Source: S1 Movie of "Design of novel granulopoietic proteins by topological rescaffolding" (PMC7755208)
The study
The authors computationally design small proteins carrying the receptor-binding site of the cytokine G-CSF (granulocyte colony-stimulating factor), and test what these designs do to cultured blood-forming cells in comparison with recombinant human G-CSF.

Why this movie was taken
It is the untreated control (PBS only, no G-CSF and no designed protein) in a set of four live-imaging movies; the other three show cells given Moevan, diSohair2 or recombinant G-CSF. The cells are NFS-60, a mouse hematopoietic line routinely used to measure granulopoietic proliferative activity. The paper's live imaging used an IncuCyte S3 system in 96-well plates at 37°C and 5% CO2. The matching 10-day experiment used surface-immobilized cells, so these probably are too. Single panel, greyscale transmitted-light view; no fluorescent marker is described. The printed clock runs from 0d 0h 0m to 9d 20h 0m, about 4 h per frame. Field 1.75 x 1.29 mm; scale bar 400 µm.

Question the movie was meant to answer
How do the number, distribution and appearance of NFS-60 cells change, if at all, over about 10 days without treatment?

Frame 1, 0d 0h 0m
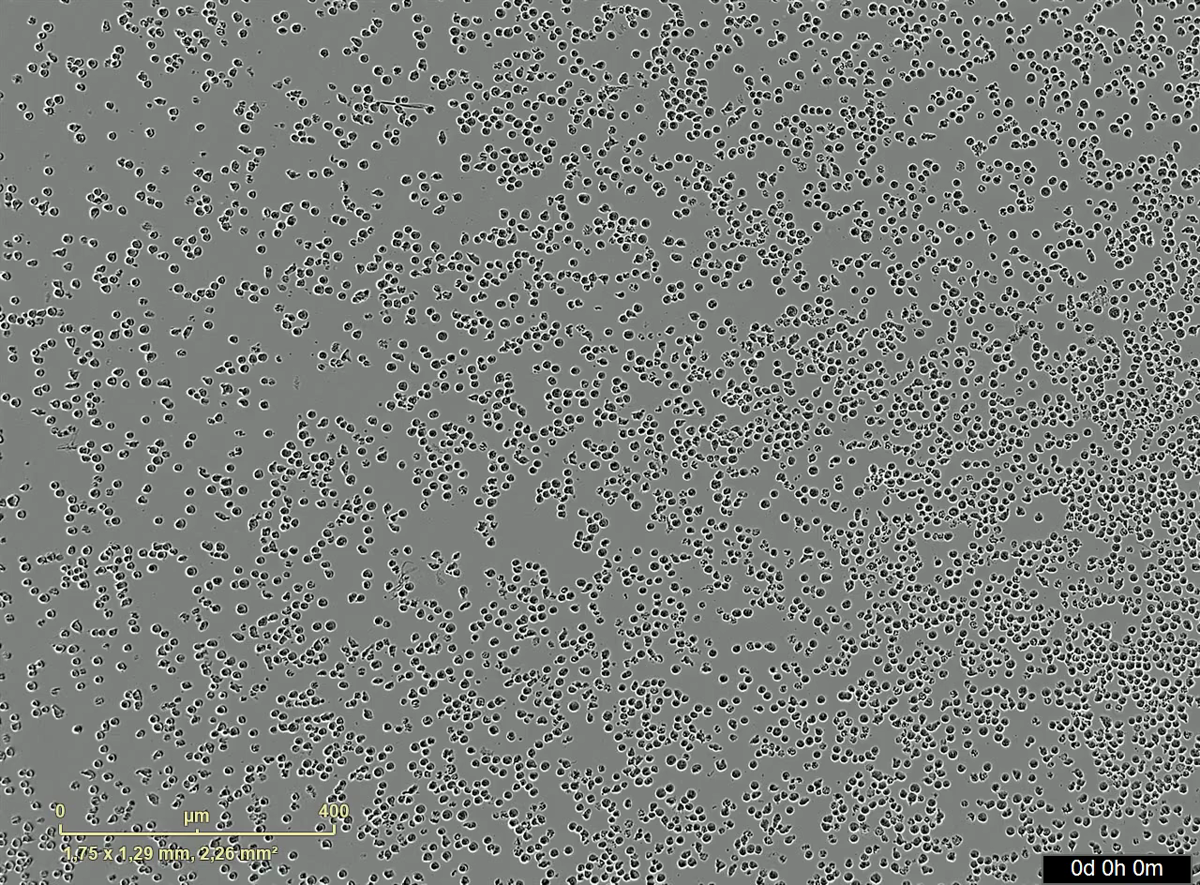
NFS-60 cells are mouse myeloid precursors that normally grow loose in suspension and depend on cytokines, usually IL-3 or G-CSF. In other work, G-CSF pairs two copies of its receptor on the cell surface. The associated JAK kinases then activate STAT, ERK and PI3K-Akt signalling, which drives division and restrains mitochondrial apoptosis. Without such a signal, cytokine-dependent cells of this kind generally stop cycling and die within days. This PBS well asks what the cells do with no receptor agonist added, giving the baseline against which the designed proteins must show an effect. Any IL-3 carried over, or factors in serum, could delay the outcome.

At the start, the population is plentiful and mostly looks intact: the majority of cells are round, smooth-edged and refractile, roughly 10-15 µm across, lying singly or in small loose groups. A minority are angular, tailed or elongated. The same forms are common among the G-CSF-treated cells of this set, which go on to multiply, so most are probably living cells with a polarised shape. A few granular bodies and small fragments suggest that some cells are dying from handling or cytokine removal. Density rises steeply toward one side of the field, where cells almost touch; uneven seeding or settling probably explains this, since no growth has yet been filmed. Touching pairs could be recent daughters or chance neighbours; one frame cannot tell.

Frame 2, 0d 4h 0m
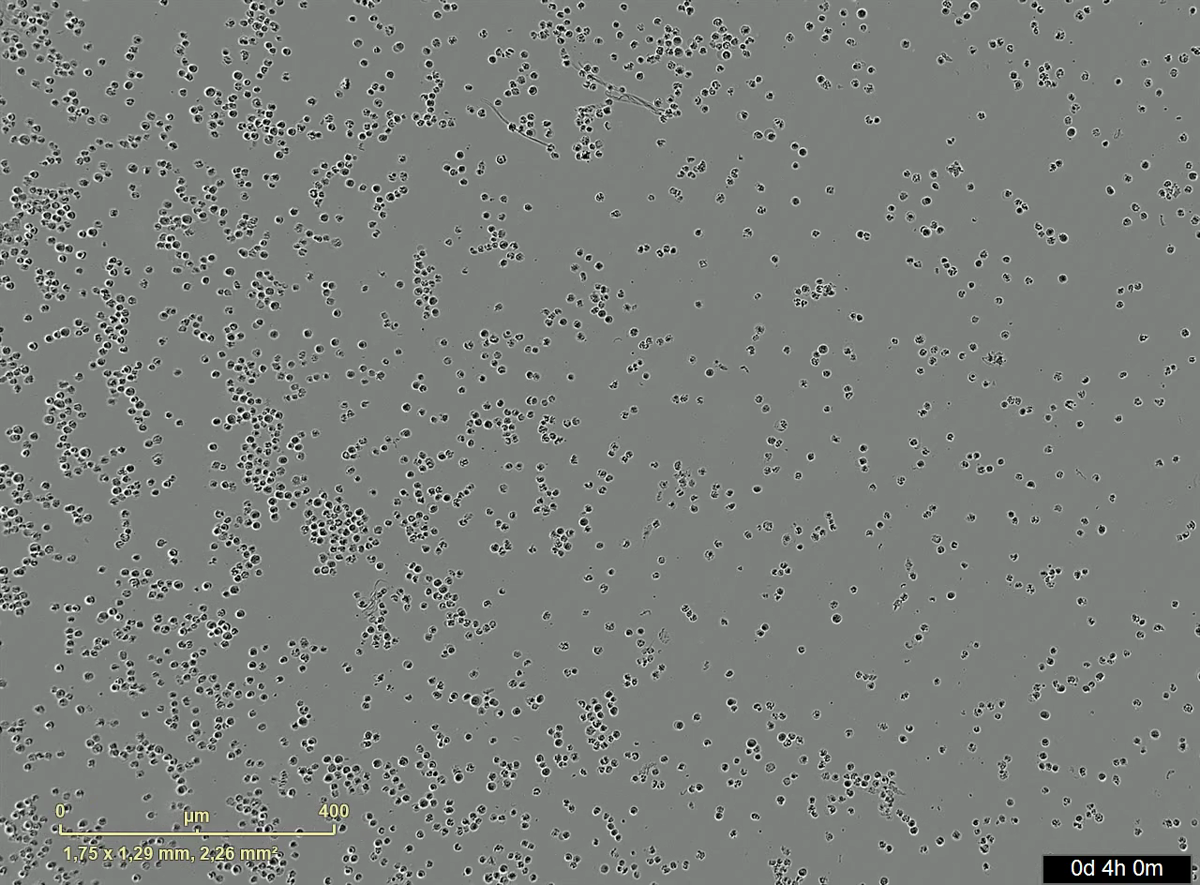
The NFS-60 cells lose their healthy form and, in the same 4 h, are swept into a new arrangement. Most shrink, the apparent diameter of isolated round cells falling from about 19 to 17 µm with the bright rim included. Many interiors turn granular or split into lobes, and the angular and tailed forms nearly vanish. Shrinkage with lobing fits apoptosis, and other cytokine-dependent lines die quickly by apoptosis when their cytokine is removed (PMC5913275). Cells in the three treated wells keep their size and smooth outlines over their own first 4 h, so lost cytokine signalling is a good candidate, though handling stress could add to it.

The redistribution is probably passive. The side that was almost packed loses about four-fifths of its cells, while the other side keeps nearly the same number, so the gradient reverses because cells left the view, not because they crossed it. Only about half the cells remain, with too little debris for the rest to have lysed here. Non-adherent cells are unlikely to crawl hundreds of micrometres together in 4 h; fluid flow or plate movement fits better. The treated wells' movies appear to begin one scan later than this one, so the plate may have been handled, perhaps for dosing, between these two frames. Most cells were clearly not firmly immobilized, and local counts are a poor measure of survival.

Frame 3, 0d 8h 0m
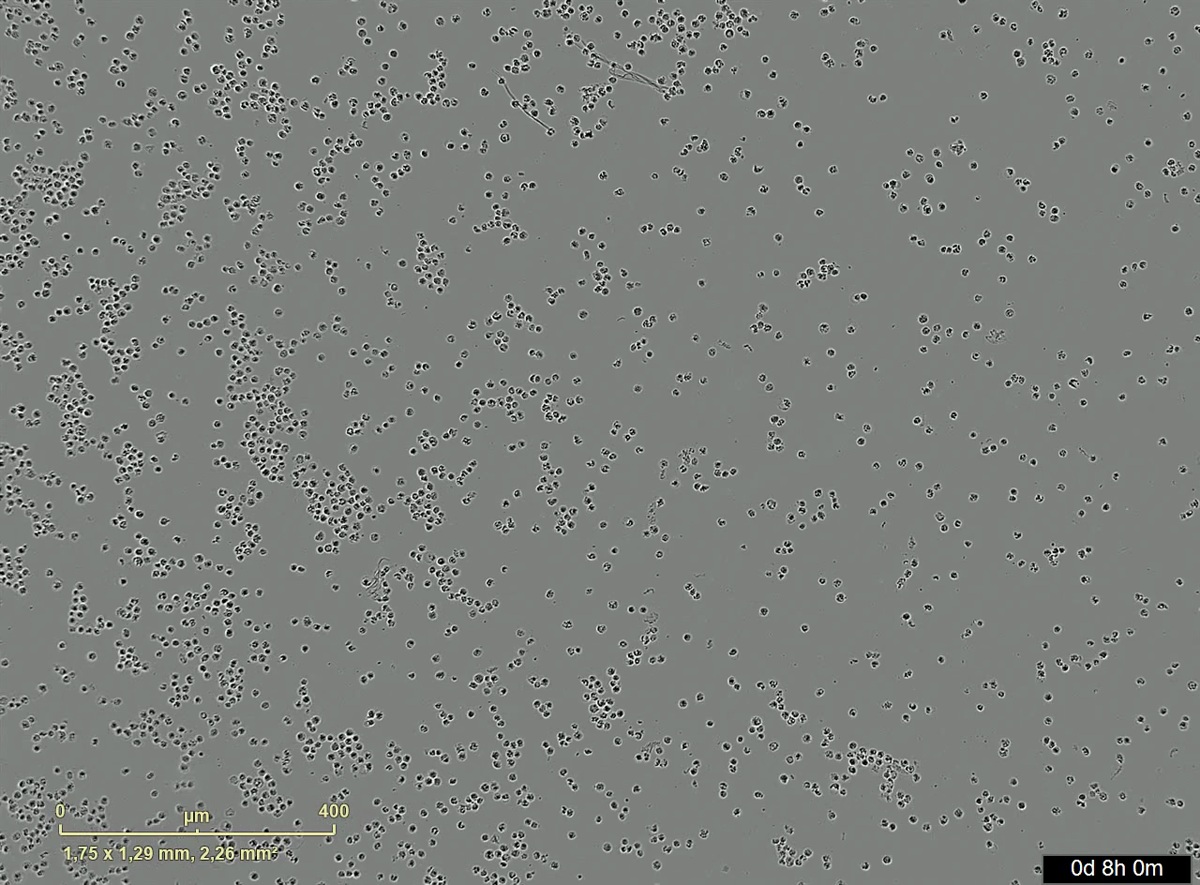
The NFS-60 cells have settled: the fibres and the larger cell groups stay in place, so the large-scale transport of the first 4 h has mostly stopped. What continues is local gathering. About a fifth of the single cells, and more of those in groups, change places; loose rows and scattered cells on the crowded side draw into tighter clumps over tens of micrometres, leaving cleaner gaps between them. Weak cell-cell adhesion combined with slow drift or limited crawling could do this; 4 h sampling cannot separate these, and fuller clumps need not mean growth.

The shrinkage has nearly levelled off: the last larger, smooth, bright-rimmed cells become fewer, but the typical cell is hardly smaller than at 4 h. Most are now small with dark, uneven interiors, as expected if cells deprived of growth signalling have already lost volume. On the sparse side one large granular mass, about 35 µm across, fades to a pale, ragged body, probably a dying cell or tight group losing its contents. The number of cells in view drops only slightly and debris stays sparse, so there is no wave of lysis yet.

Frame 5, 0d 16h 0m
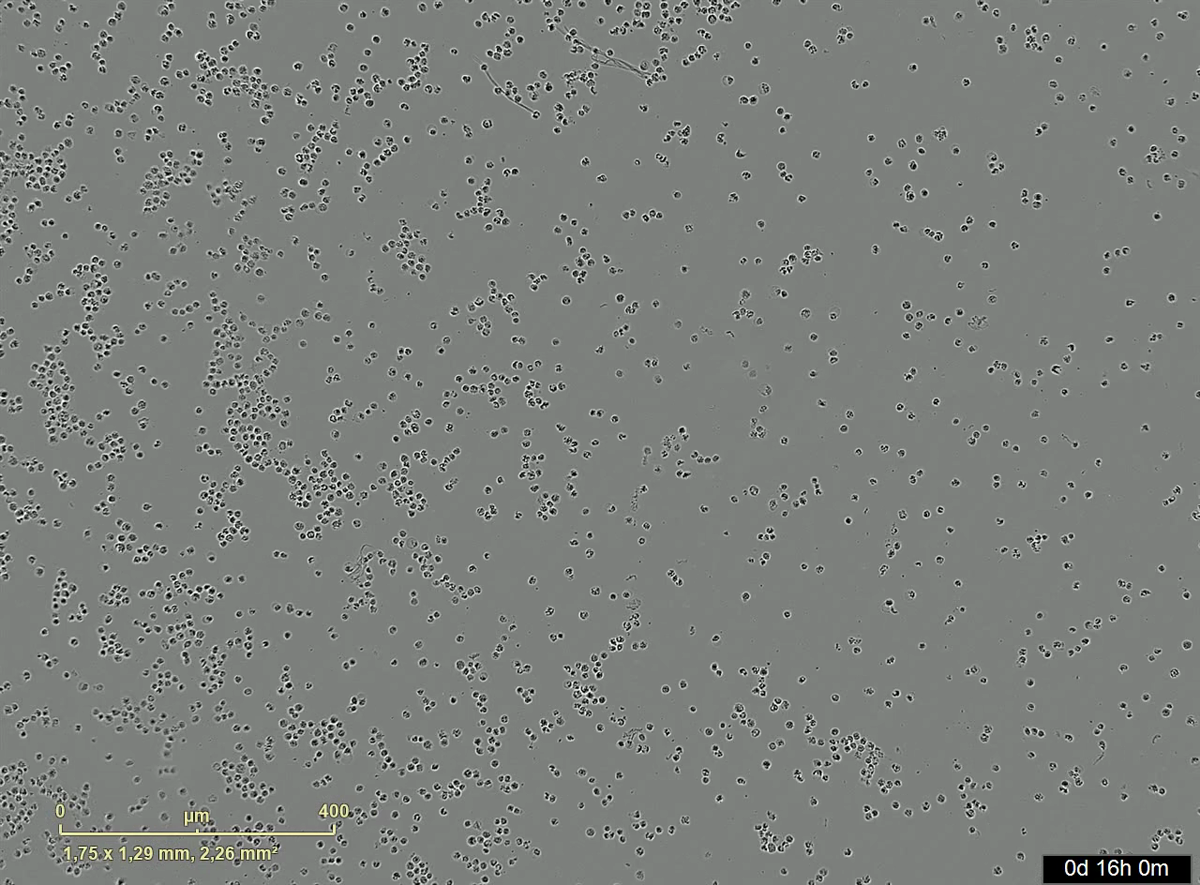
The NFS-60 cells neither multiply nor disperse over these 8 h, and the population looks stalled. The same clumps, rows and gaps persist with similar cell numbers, and no clump visibly expands as local division would make it do. In growth-supporting cytokine, lines like this typically divide about once a day, so 8 h without obvious growth fits lost mitogenic signalling but does not prove arrest.

Neighbours largely keep their positions, and the fibres shift with them, so this is a displacement of the whole view rather than migration. The gathering noted earlier has not clearly continued, which argues against sustained crawling or strong cell-cell attraction.

Condition is what changes: in several groups, some cells turn pale and low in contrast beside still-dark, rimmed neighbours. By 12 h at least one single cell on the sparse side also carries a smooth, pale blister nearly as large as itself, still there at 16 h. In other cells, large lasting blebs precede membrane rupture, which is followed by loss of contents (PMC6994697), so leaking membranes are plausible here, though cells lifting out of focus would also look pale. Most bodies remain whole, so any loss is gradual and cell-by-cell.

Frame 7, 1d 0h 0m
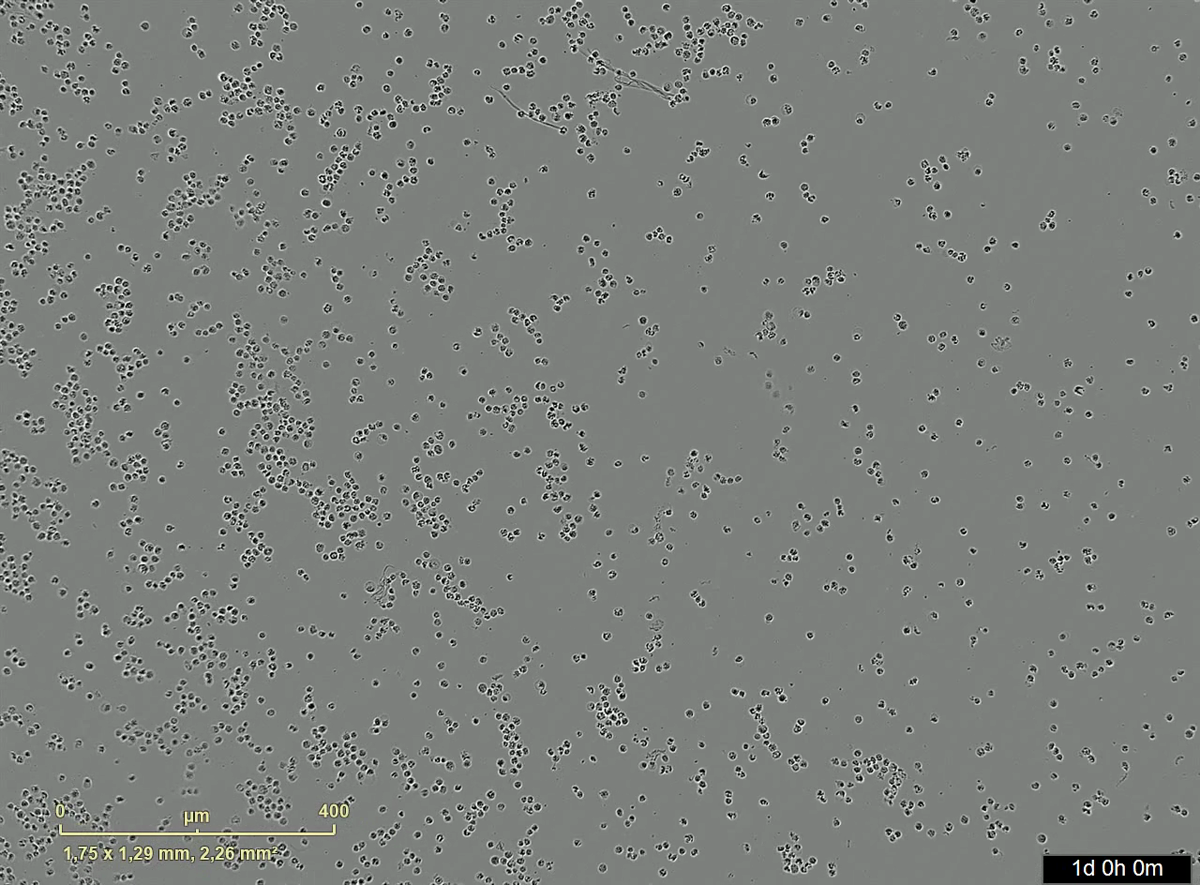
By one day, about one normal division time for a cytokine-fed line like this, the NFS-60 population has neither doubled nor collapsed, but its loosest cells are moving again. The groups hold still until 20 h. In the next 4 h about a fifth of the single cells leave their places while many close neighbours stay fixed, and some strays join nearby clumps. Such selective movement suggests that some cells grip the surface and others barely hold on; a slight flow could shift the loose ones, as could limited crawling by survivors. Cells newly present at the edges entered as the whole view shifted and are not offspring. The number in view slips by roughly 5%, which supports little net growth without receptor signalling, although a few divisions outweighed by deaths or drift would look the same.

Several pale cells in the crowded groups regain darker interiors and clearer rims, so height above the surface or focus explains part of the paling seen at 16 h. An isolated pale pair and the blistered cell on the sparse side do not recover, although their neighbours are sharp, so leakage remains likely for those. Most bodies stay whole and debris stays sparse. The cells may be living on reserves or residual survival factors, but dead cells can also stay intact for hours, so their viability is unknown.

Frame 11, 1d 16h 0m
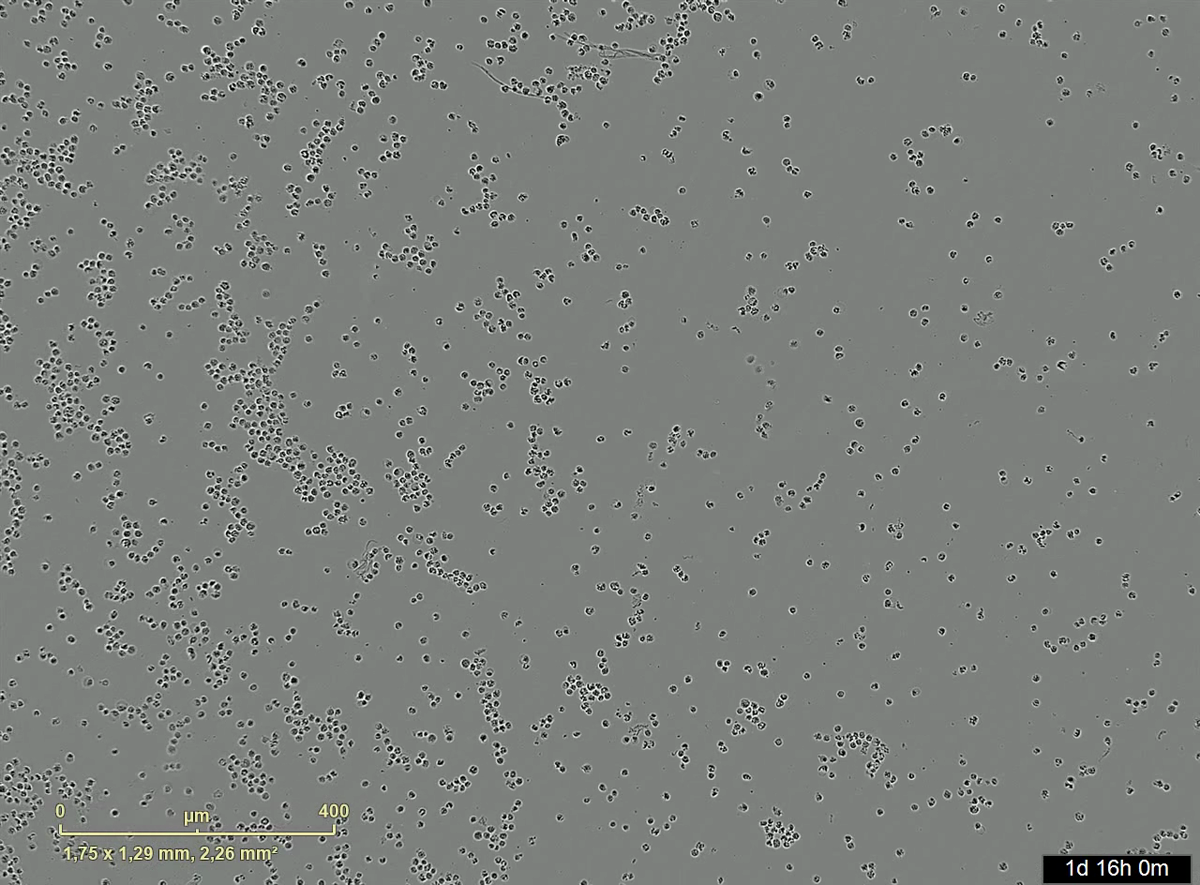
By 40 h, well past one normal division time, the NFS-60 cells still show no net expansion; instead, they pack together in a burst and then stop. In the first 8 h, loose cells keep leaving their places, about a fifth of the singles in the first 4 h and a tenth in the next, while smaller groups become compact rosettes with barer substrate around them. By 1 d 12 h the large clump has tightened and its loose upper branch has narrowed into a strand. After that nearly every cell stays put. The number in view falls by about 6% rather than rising, so this is rearrangement, with some cells drifting away or dying, and not clonal growth.

Weak adhesion could hold cells that touch, with limited crawling or gentle fluid drift bringing them together. A non-living fibre also swings relative to its neighbour, so passive forces, or tugging by attached cells, are moving material here. Clumping therefore does not prove that the cells are alive.

Most bodies remain whole and debris is still scarce. Lost mitogenic signalling fits the absence of growth, but a wave of lysis is not visible; residual survival factors may be delaying death.

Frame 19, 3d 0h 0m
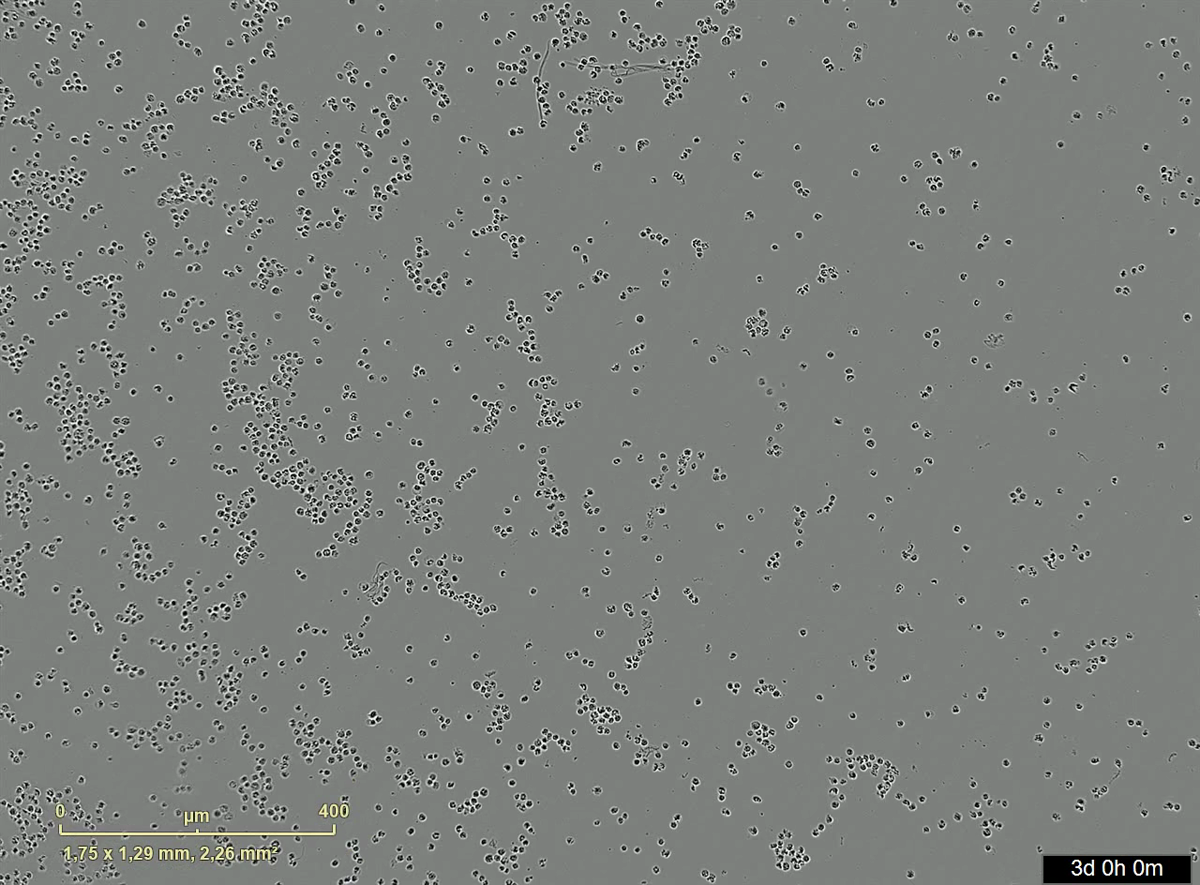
By three days, roughly three cytokine-fed division times, the NFS-60 population still has not expanded, and its cells show little sign of activity. For over a day nearly every clump, row and single cell keeps its arrangement, arguing against sustained crawling, continued gathering or clonal growth. Then, within the last 4 h, many groups rearrange together: the large clump opens gaps, nearby clusters loosen or bend into hooks, and a fibre near the top swings round with cells beside it. Such a sudden, shared change after long stillness points to fluid movement or plate disturbance, so cell-cell and cell-surface attachment is probably weak. The earlier tightening may likewise have been passive.

Most bodies remain small, dark and whole, with little new debris. That fits cells arrested without mitogenic signalling, but also condensed corpses, which can persist where no phagocytes clear them. My earlier idea that death was delayed is therefore untested: many cells may already be dead without having broken up.

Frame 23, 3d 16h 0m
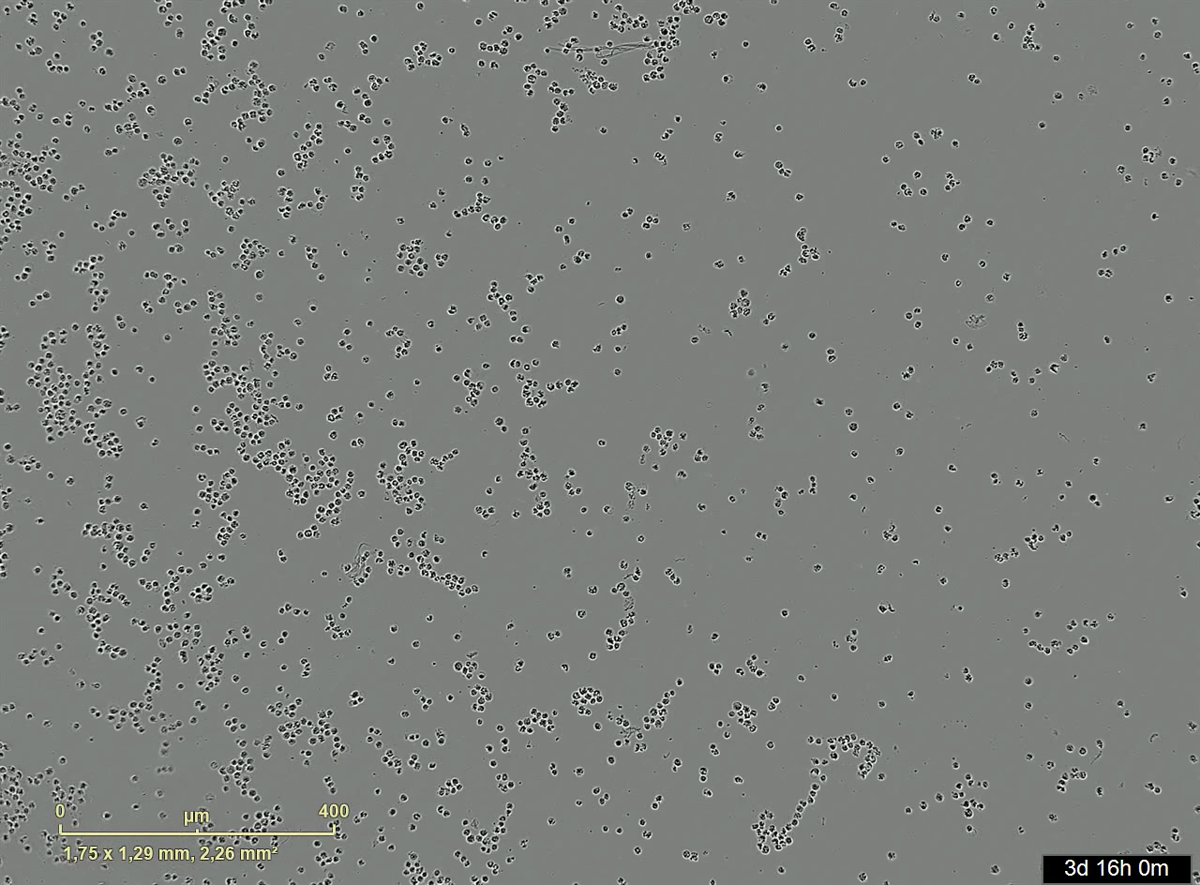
By 3 d 16 h the NFS-60 population still shows no net growth, but its weakly held groups keep being reshaped. Neighbouring groups change in opposite ways: within the first 4 h an open hook beside the crowded side closes into a compact rosette, while on the sparse side a tight cluster loosens into an arc. The dense clump near the edge stretches a tail, draws it back and then opens around a gap, with no obvious gain in cells.

This continued, partly reversible motion weakens my idea of one brief disturbance at 3 d. Repeated small flows, perhaps from plate handling at each scan, could shuffle loosely attached cells. Residual crawling in some cells might also explain why neighbours move differently, but 4 h sampling cannot decide.

Most bodies stay small, dark and whole, and debris remains sparse. The loss of proliferation fits absent mitogenic signalling, whereas viability is still unresolved: movement alone does not show that these cells live.

